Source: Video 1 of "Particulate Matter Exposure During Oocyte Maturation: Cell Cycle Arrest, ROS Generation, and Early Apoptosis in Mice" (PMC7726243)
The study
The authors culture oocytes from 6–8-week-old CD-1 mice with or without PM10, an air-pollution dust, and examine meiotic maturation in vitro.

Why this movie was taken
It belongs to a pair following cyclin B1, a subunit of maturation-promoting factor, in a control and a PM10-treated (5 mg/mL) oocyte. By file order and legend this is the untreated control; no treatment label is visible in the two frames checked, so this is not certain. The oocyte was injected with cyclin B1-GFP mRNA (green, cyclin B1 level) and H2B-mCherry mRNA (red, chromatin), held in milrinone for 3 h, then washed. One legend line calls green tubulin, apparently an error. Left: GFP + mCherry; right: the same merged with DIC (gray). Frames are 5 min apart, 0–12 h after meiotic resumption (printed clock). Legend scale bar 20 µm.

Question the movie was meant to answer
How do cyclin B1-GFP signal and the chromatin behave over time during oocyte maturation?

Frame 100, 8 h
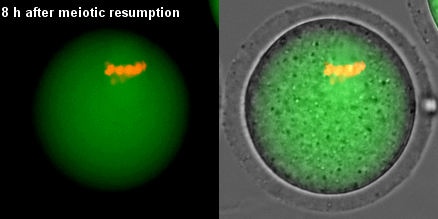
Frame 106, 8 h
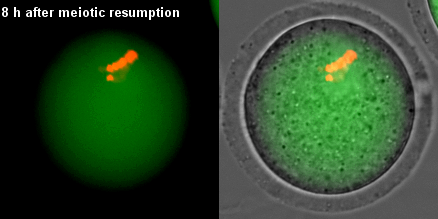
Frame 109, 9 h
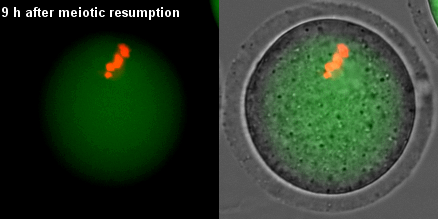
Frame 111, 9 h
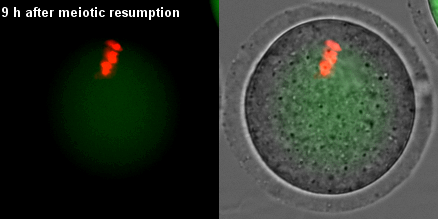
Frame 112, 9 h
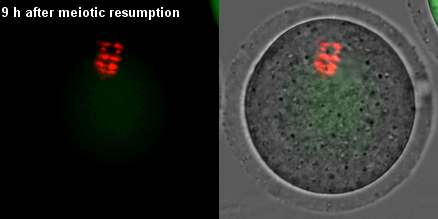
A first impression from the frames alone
The spindle axis tilts away from the cortex before anaphase, then swings back in the opposite sense, apparently returning the original cortical pole to the polar body. Frames: the H2B band lies parallel to the nearest cortex until about frame 99, so its presumed spindle axis points into the cortex. The band then pivots progressively until the axis is nearly parallel to the cortex when homologues split (frame 112). From frame 112 to 120 the set-to-set axis turns in the opposite sense until it again points into the cortex. If the rotation in the image is followed continuously, the pole that first led migration is also the one that enters the polar body. Established: off-axis spindles at anaphase onset occur in other mouse oocytes, and actin can drive them into the cortex. Inference: this is a reversible excursion rather than a spindle that never oriented. It could mean that cortical polarity set up during migration is remembered, or that the spindle is elastically tethered at one pole. Depth is unresolved, and microtubules and actin are unlabelled.

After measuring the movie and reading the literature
Egg spindle swings sideways, then partly back
In one mouse egg cell, the row of chromosomes turned about 70 degrees sideways in the hour before dividing and then turned part-way back while dividing, so that the side first facing the cell surface appears to be the one expelled into the polar body.

Before a mouse oocyte expels its first polar body, its spindle normally migrates pole-first towards the nearest cortex. The first reader noticed that in this oocyte the spindle seemed to tip sideways, then swing back as the homologues separated. Poles, actin and depth are not visible, and this is the only one of the four movies with an anaphase, so cause and repeatability are untested.

The movement of the chromosomes is real. The metaphase plate kept one orientation for 45 minutes (normal 90.3 ± 2.2°, frames 90–99), then turned to about 160° by frame 111, just before the homologues parted. Choice of threshold alters the end angle by at most 9°. The plate stayed edge-on and moved less than 11° per frame, so its two faces can be followed. It did not begin pointing straight at the cortex: its normal was already about 25° off radial. Granules away from the spindle rotated only 7–12° in frames 95–112 and kept turning the same way when the axis reversed, which excludes rolling.

One check is only partly favourable. The granule-poor zone around the spindle turned the same way but by about 40°, and later. The plate may have been partly skewed in the spindle before anaphase; by frame 113 segregation itself ran along 172°, so the division axis was then truly sideways.

During anaphase the line joining the sets turned back from 172° to about 113°. The sets themselves rotated only about 30°; the rest is one set rising to the cortex while the other sank. The axis then overshot the cortical normal as the polar body moved. In this oocyte (1 of 1), the set on the originally cortical side was extruded.

Remembered polarity or an elastic tether is not shown. Either side had an even chance, the return is incomplete, and after sideways drift simple proximity predicts much the same bud site.

The return has a known counterpart. Wei and colleagues (PMC6168559) describe untreated oocytes entering anaphase I with non-perpendicular spindles; where one pole became anchored to the cortex, migration and protrusion restored asymmetric division (n = 13). Meiosis II spindles also rotate between paired protrusions, and two bulges flank a dip here at frames 117–118, though the return starts about 15 minutes earlier.

What remains less familiar is the tilt in the preceding hour, as cyclin B1-GFP begins to fall; two monotonic trends in one cell prove no link. Figure 2A pictures the tilted plate; I found no comment in the passages read.

Verdict: a real excursion in one oocyte, best read as another off-axis meiosis I anaphase being corrected. Marked poles tracked in 3D in many controls would decide whether pole fate is kept.

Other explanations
1. Remembered cortical polarity or elastic tether at the first leading pole. FOR: the originally cortical side is extruded (1 of 1); bud centre about 95–105° is near the originally facing cortex (about 80–90°) allowing 10–15° of cytoplasmic rotation. AGAINST: either side had an even chance; the plate had drifted so that its nearest cortex at f111 was already about 91°, so proximity predicts the same site; the polar-body set meets cortex at about 120°; set planes return only about 30°. Probability 0.08.
2. Whole-oocyte rolling. AGAINST: 7–12° of granule rotation in one sense throughout. Below 0.02 as sole cause.
3. Depth tilt of the plate. AGAINST: stays edge-on, sets separate cleanly in plane. FOR a component: plate half-length falls 11.7 → 9.7 px. 0.05 as sole cause.
4. Plate skewed within a spindle that turned less than 70° before anaphase. FOR: the granule-poor zone turned only about 40° and lagged. AGAINST: at f113 segregation runs along 172°, close to the plate normal at f111–112; zone outline is crude and nearly round by f111. About 0.2 for an appreciable contribution.
5. Tilt triggered by cyclin B1 loss. FOR: tilt starts at f100, GFP below 97% of peak at f99; step rates correlate (Spearman 0.74). AGAINST: n = 1, two monotonic trends; tilt rate plateaus at about 5–9° per frame while loss accelerates fourfold. About 0.12 as cause of the tilt (not exclusive of the others).
6. Perturbation by overexpressed cyclin B1 or light: not testable.

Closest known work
Nearest, opened: PMC6168559 (Wei 2018; passages; its figures and movies not viewed). Same: mouse MI, untreated oocytes entering anaphase with non-perpendicular spindles; when one pole anchored to the cortex after anaphase onset, migration and protrusion gave asymmetric division (n = 13). It also cites earlier work in which a parallel MI spindle rotates 90° after anaphase. Left as possibly new: the large tilt during the hour before anaphase, and following the same side through tilt and return; angle there was measured only in the frame before anaphase onset.
PMC8448345 (opened) and PMC3179692 (opened): MII rotation from parallel to perpendicular, with paired protrusions and midzone furrow. Differs: meiosis II, furrow-dependent, no preceding excursion.
PMC7341875 (opened): post-anaphase spindle speed; analyses only spindles keeping one orientation.
PMC6416240 (not opened; search listing): early cyclin B1 destruction, not orientation.

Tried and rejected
Whole-cell rolling: too small and one-directional. Depth tilt as sole cause: rejected. Splices/duplicates: none. Threshold artefact from saturated H2B: pivot holds, up to 9° uncertainty at f110–111. Visible furrow as initiator of the return: rim change 1.5 px or less before f117. Repeat in Movies 2–4: no anaphase. GFP-loss coupling: correlated, uninterpretable at n = 1. DIC clear-zone axis as independent check: same sense but only about 40°, partial support. The 93–105 px annulus rotation gave one 13.5° jump at f103 at the moving bright droplet; discarded. Automated f112 set assignment failed; discarded.

